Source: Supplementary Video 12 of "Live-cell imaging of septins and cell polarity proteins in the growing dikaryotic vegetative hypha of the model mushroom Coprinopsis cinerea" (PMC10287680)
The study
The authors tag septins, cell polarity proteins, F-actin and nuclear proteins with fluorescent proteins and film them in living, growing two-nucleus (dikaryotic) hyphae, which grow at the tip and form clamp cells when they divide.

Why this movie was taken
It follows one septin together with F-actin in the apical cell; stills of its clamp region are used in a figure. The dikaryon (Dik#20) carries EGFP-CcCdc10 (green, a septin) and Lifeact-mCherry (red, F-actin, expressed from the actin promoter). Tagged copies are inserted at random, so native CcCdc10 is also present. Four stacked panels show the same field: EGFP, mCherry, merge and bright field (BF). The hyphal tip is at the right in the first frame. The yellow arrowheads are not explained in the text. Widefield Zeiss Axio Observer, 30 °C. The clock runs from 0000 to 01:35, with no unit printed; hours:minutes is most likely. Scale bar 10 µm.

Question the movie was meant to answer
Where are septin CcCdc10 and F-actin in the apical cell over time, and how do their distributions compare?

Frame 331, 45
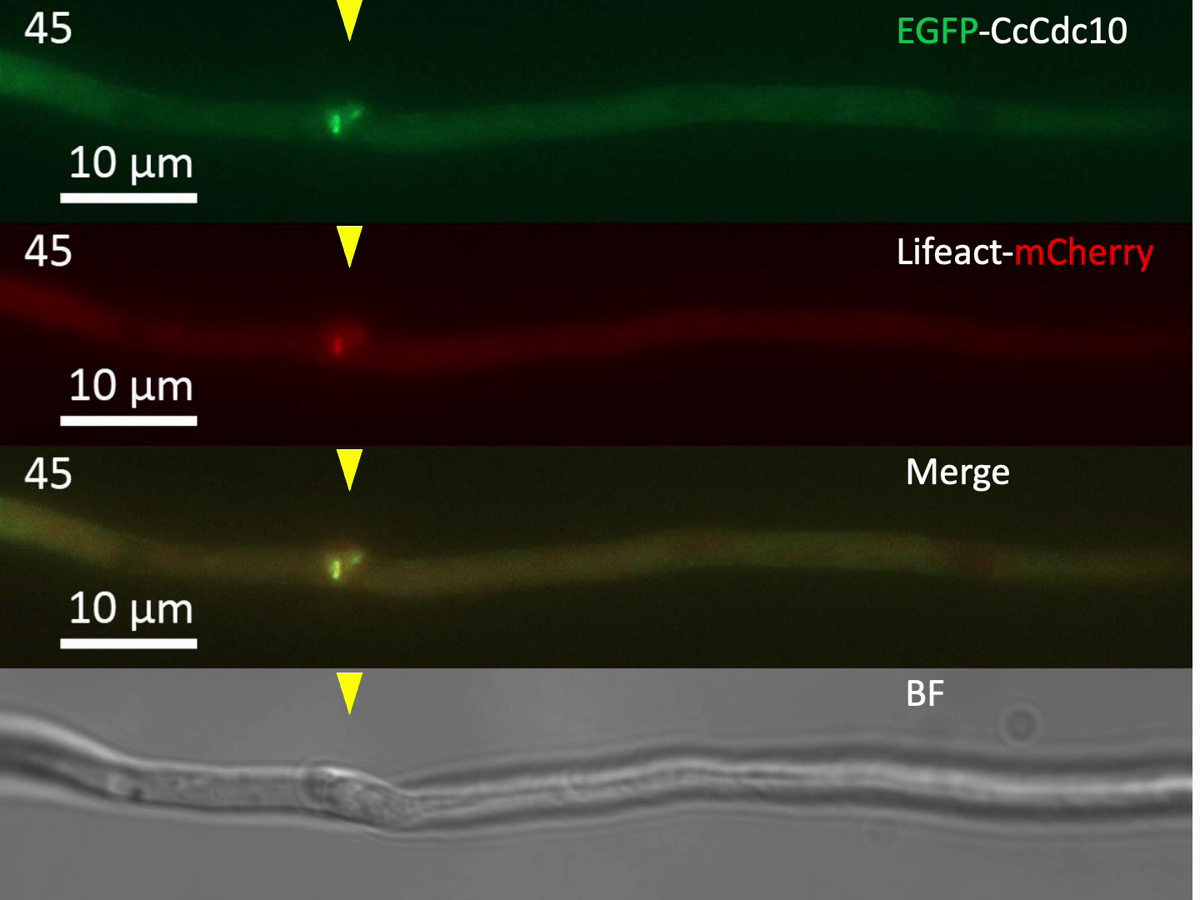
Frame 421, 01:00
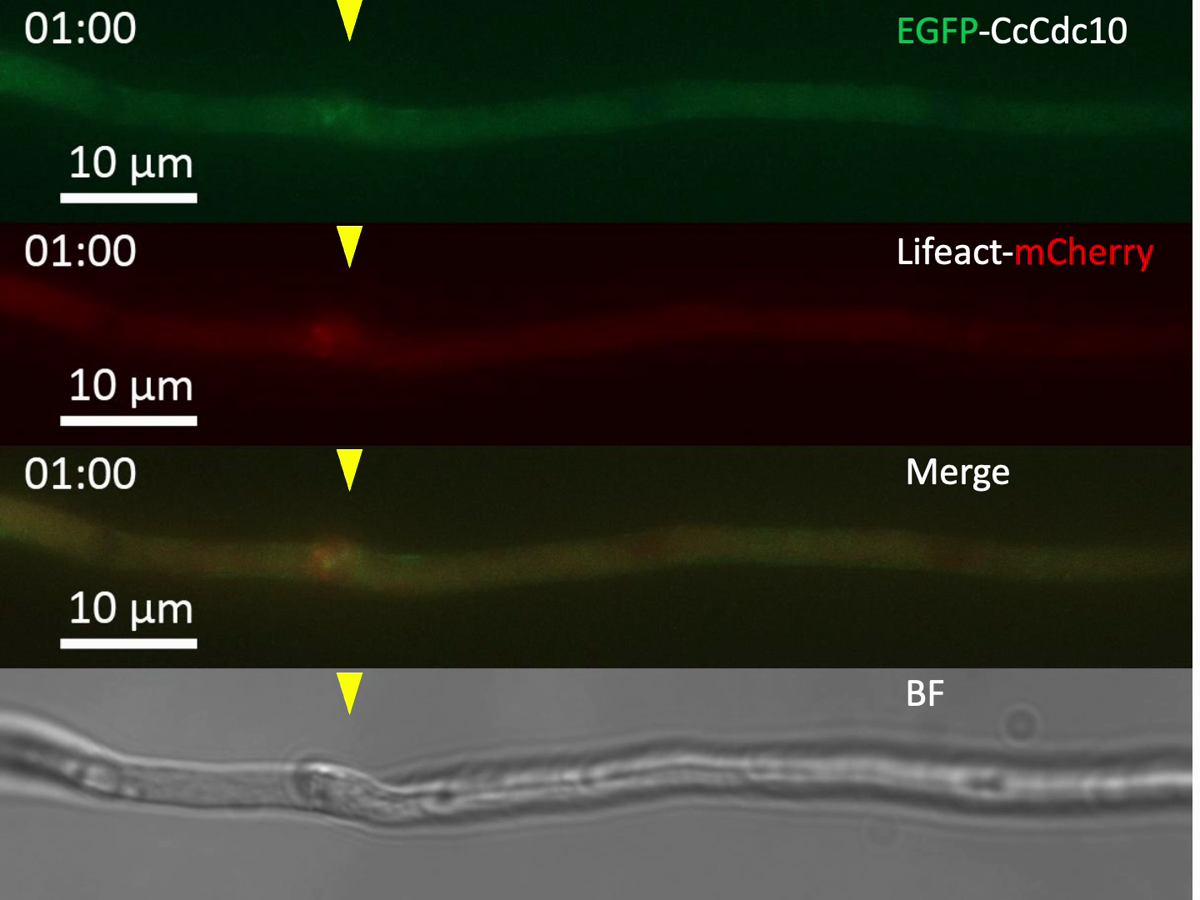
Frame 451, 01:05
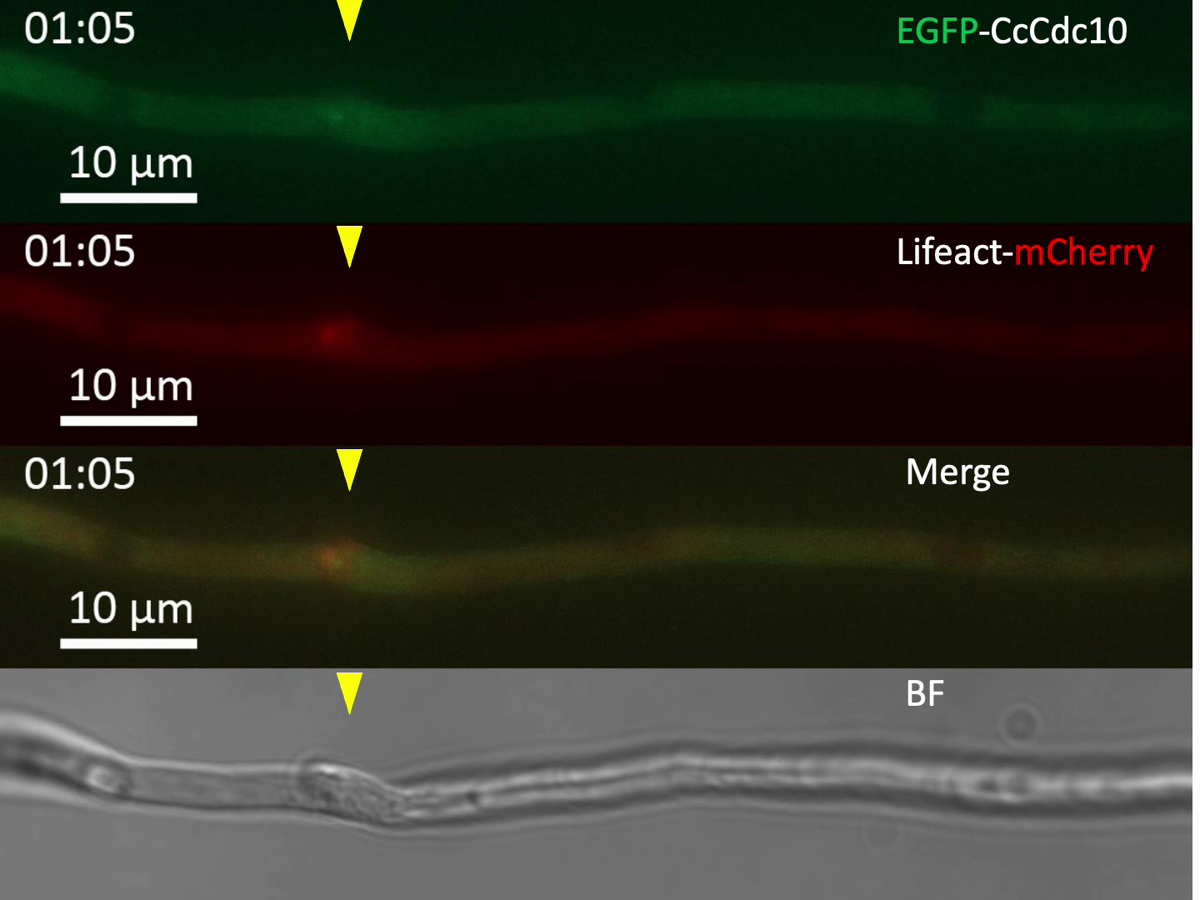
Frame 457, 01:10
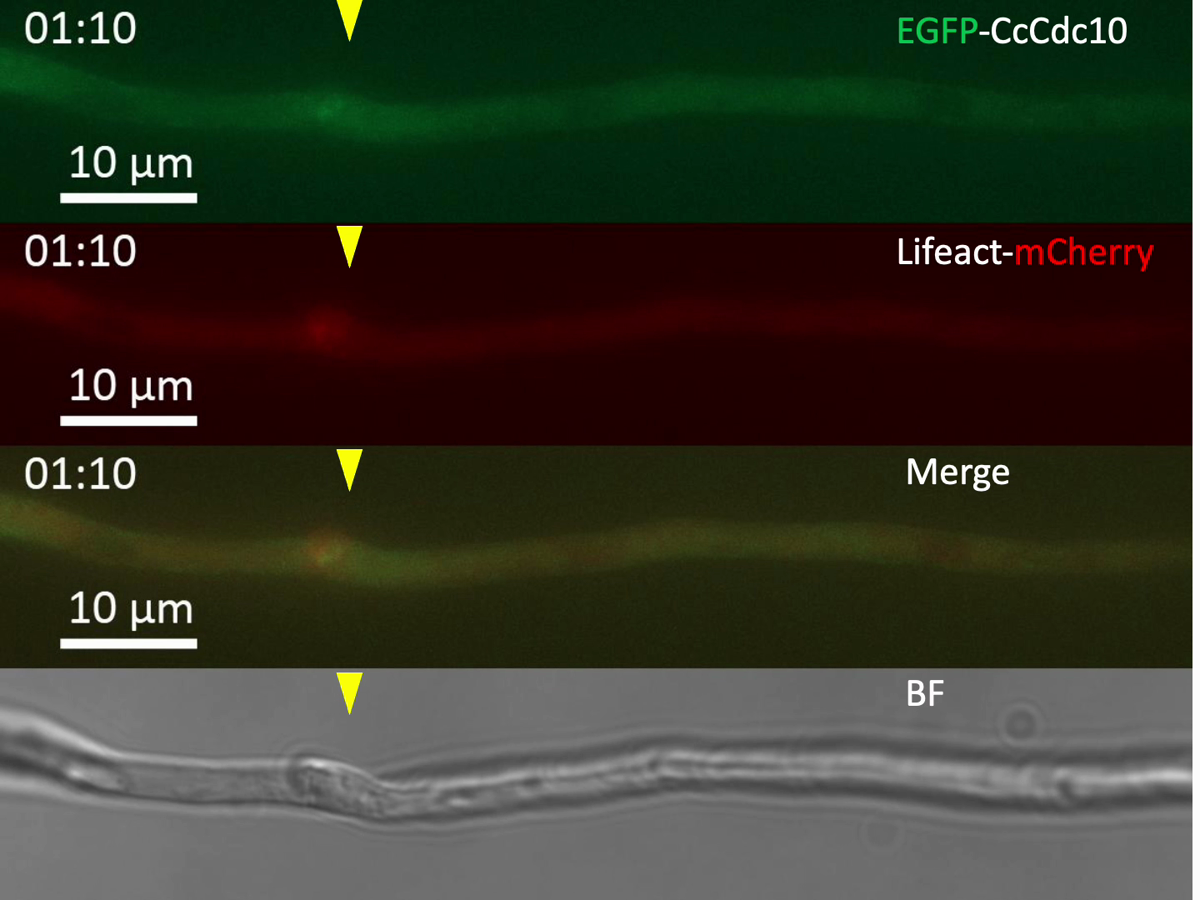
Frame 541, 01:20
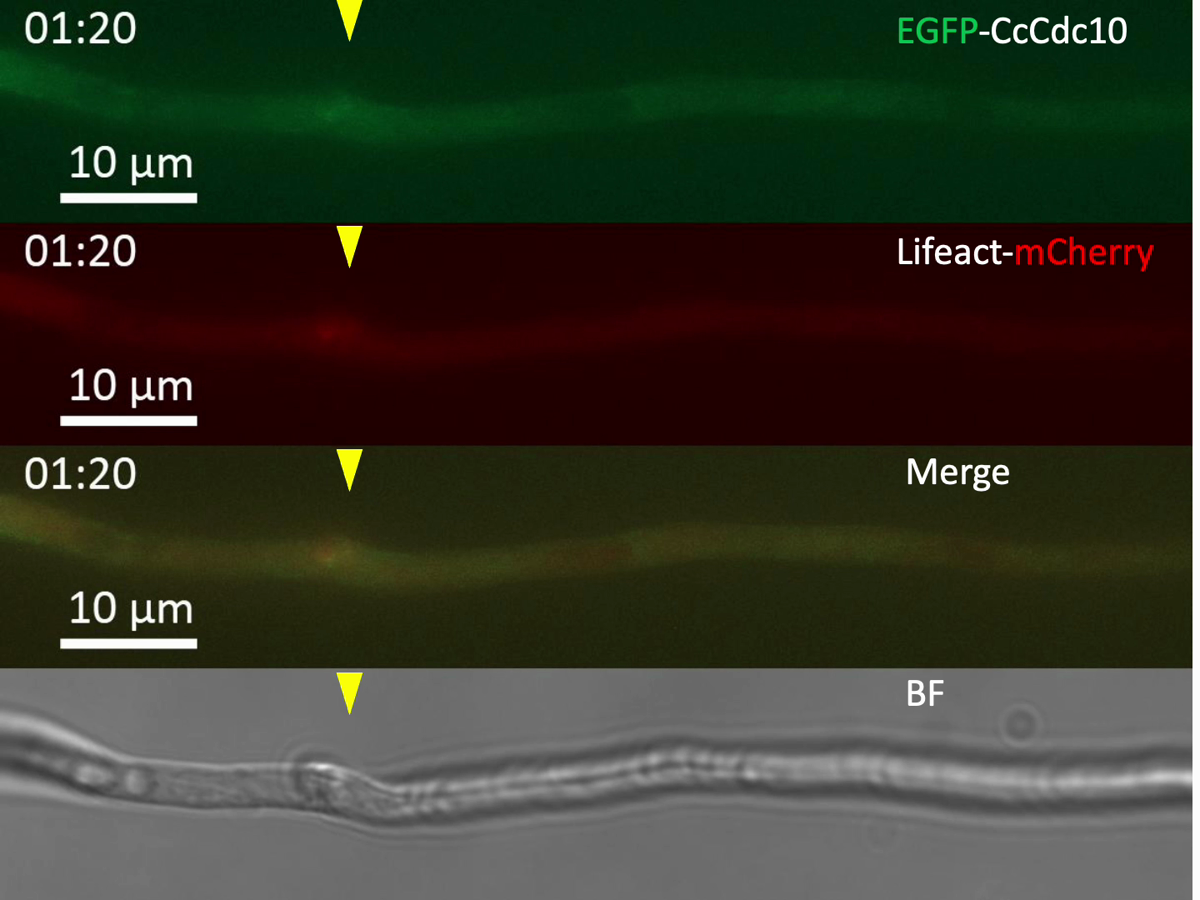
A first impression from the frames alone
Diffuse septin steps down across the presumed nuclei, as if they divide the cytoplasm into compartments. Seen: from clock 40 the diffuse EGFP-CcCdc10 is stronger on the clamp side of the leading presumed nucleus than on its tip side. The merge shifts from septin-rich to relatively Lifeact-rich at that zone, not gradually along the hypha. At 50-55 the stretch between the two zones stands out as a septin-bright segment, and from 01:05 a second bright stretch lies between the clamp and the rear zone. The step stays with the leading zone for roughly 40 minutes, fading toward the end. Established: small soluble proteins normally even out over such short distances within minutes. Inference: nuclei that nearly fill the hypha may hinder exchange of large septin complexes, or septin released from the division rings may be held behind them, or septin may bind cortex or organelles differently in each stretch. The earlier notes treat these zones only as nuclear markers. Focus, hyphal thickness and vacuole content could cause part of the step, although a change in the ratio of the two probes argues against thickness alone.

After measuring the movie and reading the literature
No proven septin step across the leading nucleus
In one fungal hypha the dark, septin-free nuclei are real, but the drop in septin past the leading one is a decline that the second colour shares and that was there before it arrived; the rear one is unsettled.

As the new apical cell forms, two dark gaps appear in the diffuse green septin signal and drift along the hypha. In the leading gap green falls to about half of its surroundings while red Lifeact does not change (9 of 9 time points). The paper describes such gaps as nuclei that septins do not enter. The question is whether septin also differs on the two sides, as if nuclei divided the cytoplasm. The decisive tests, a free cytosolic marker and photobleaching, do not exist in these movies, so exchange itself is untested.

At the leading nucleus green is about 18% lower on the tip side, but red is lower by the same amount, and windows placed anywhere along the hypha usually show a decline. The decline was also there 10-20 minutes earlier: at the same place, clock 20-30, green was 0.78-0.86 and red 0.75-0.84. It was absent at clock 10-15, so it is not a permanent feature, but it came before the nucleus. Dividing by the earlier profile leaves 1.02±0.03 in green, with 0 of 9 points below 0.90; an artificial 20% step was recovered as 0.82. The merge shows no consistent shift: just ahead of the gap it is greener in 6 of 9 points, while a wider window is redder in 5 of 9.

The rear nucleus is less clear, and part of it goes against this reading. The merge is greener on the tip side in 8 of 9 points, so the first reader's bright middle stretch is visible. A weak spot in red at 28-31 µm, present in all 8 points before clock 40, accounts for part. A drop of 11% in flat-fielded green does appear after arrival, but red drops equally, so it is not specific to septin. Haze from the bright clamp could contribute; this is untested.

Straight edges in both colours, some at the codec's block spacing, may sharpen slopes into steps.

Two confocal movies do not repeat the step. In Movie 3 the tip side is brighter in 16 of 16 points, the opposite direction; in Movie 2 the clamp side is brighter in only 3 of 11.

For this one hypha, ordinary nuclear exclusion on a shared decline explains the leading zone. Its optical or biological cause is inferred. Differences under about 10%, and the rear zone, remain open. The paper neither reports nor plots such a step.

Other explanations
(1) Nuclei hinder exchange of septin complexes: predicts an EGFP-specific step arriving and moving with the nucleus. At the leading nucleus not seen (1.02±0.03; 20% spike recovered). At the rear a drop in both probes appears after arrival, which a general cytoplasmic hindrance could also give, as could haze from the bright clamp. About 6%. (2) Septin released from division rings held behind nuclei: predicts rising clamp-side EGFP. Median EGFP of the whole stretch falls from 23 to 12 display units over clock 35-80 (display change at 70), but bleaching could hide a rise. About 2%. (3) Septin binds cortex or organelles differently by stretch: CcCdc11b labels tubules in the posterior region; the rear greener stretch would fit, but fixed red unevenness accounts for part. About 4%. (4) Compression alone: sharpens edges, but dips persist over independently acquired time points and in confocal movies, so not the whole.

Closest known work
Nearest opened: PMC10287680 (source, read): same exclusion of septins from nuclei; no claim about septin levels on either side. What is left as new is nothing shown; only a possible small difference at the rear nucleus. PMC6775453 (opened in part): oomycete nuclei in narrow hyphae, shape and movement, no protein step. PMC2946335 (listing only): tagged septins in Ustilago maydis. PMC3158749 (listing only): modelled protein diffusion in cytoplasm. Searches in checks returned no paper on nuclei partitioning cytosolic septin.

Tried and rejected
Movie 5 photoactivation as a crossing test: only the tip is activated and fades within minutes, no nucleus clearly crossed. Movie 9 as cytosolic control: signal too weak. Position-matched test in Movie 3: tracks of the two nuclei mixed late, so discarded; its first three, correctly tracked, points were above the match (EGFP 1.12, 1.22, 1.31 against 1.09), again tip-bright. At 45 min the rear search in a check picked a wrong minimum (19.4 µm); a check found 26.0 µm. Background rise at clock 70 handled by subtraction. The earlier statement that the slope was present throughout is withdrawn: it is seen from clock 20.

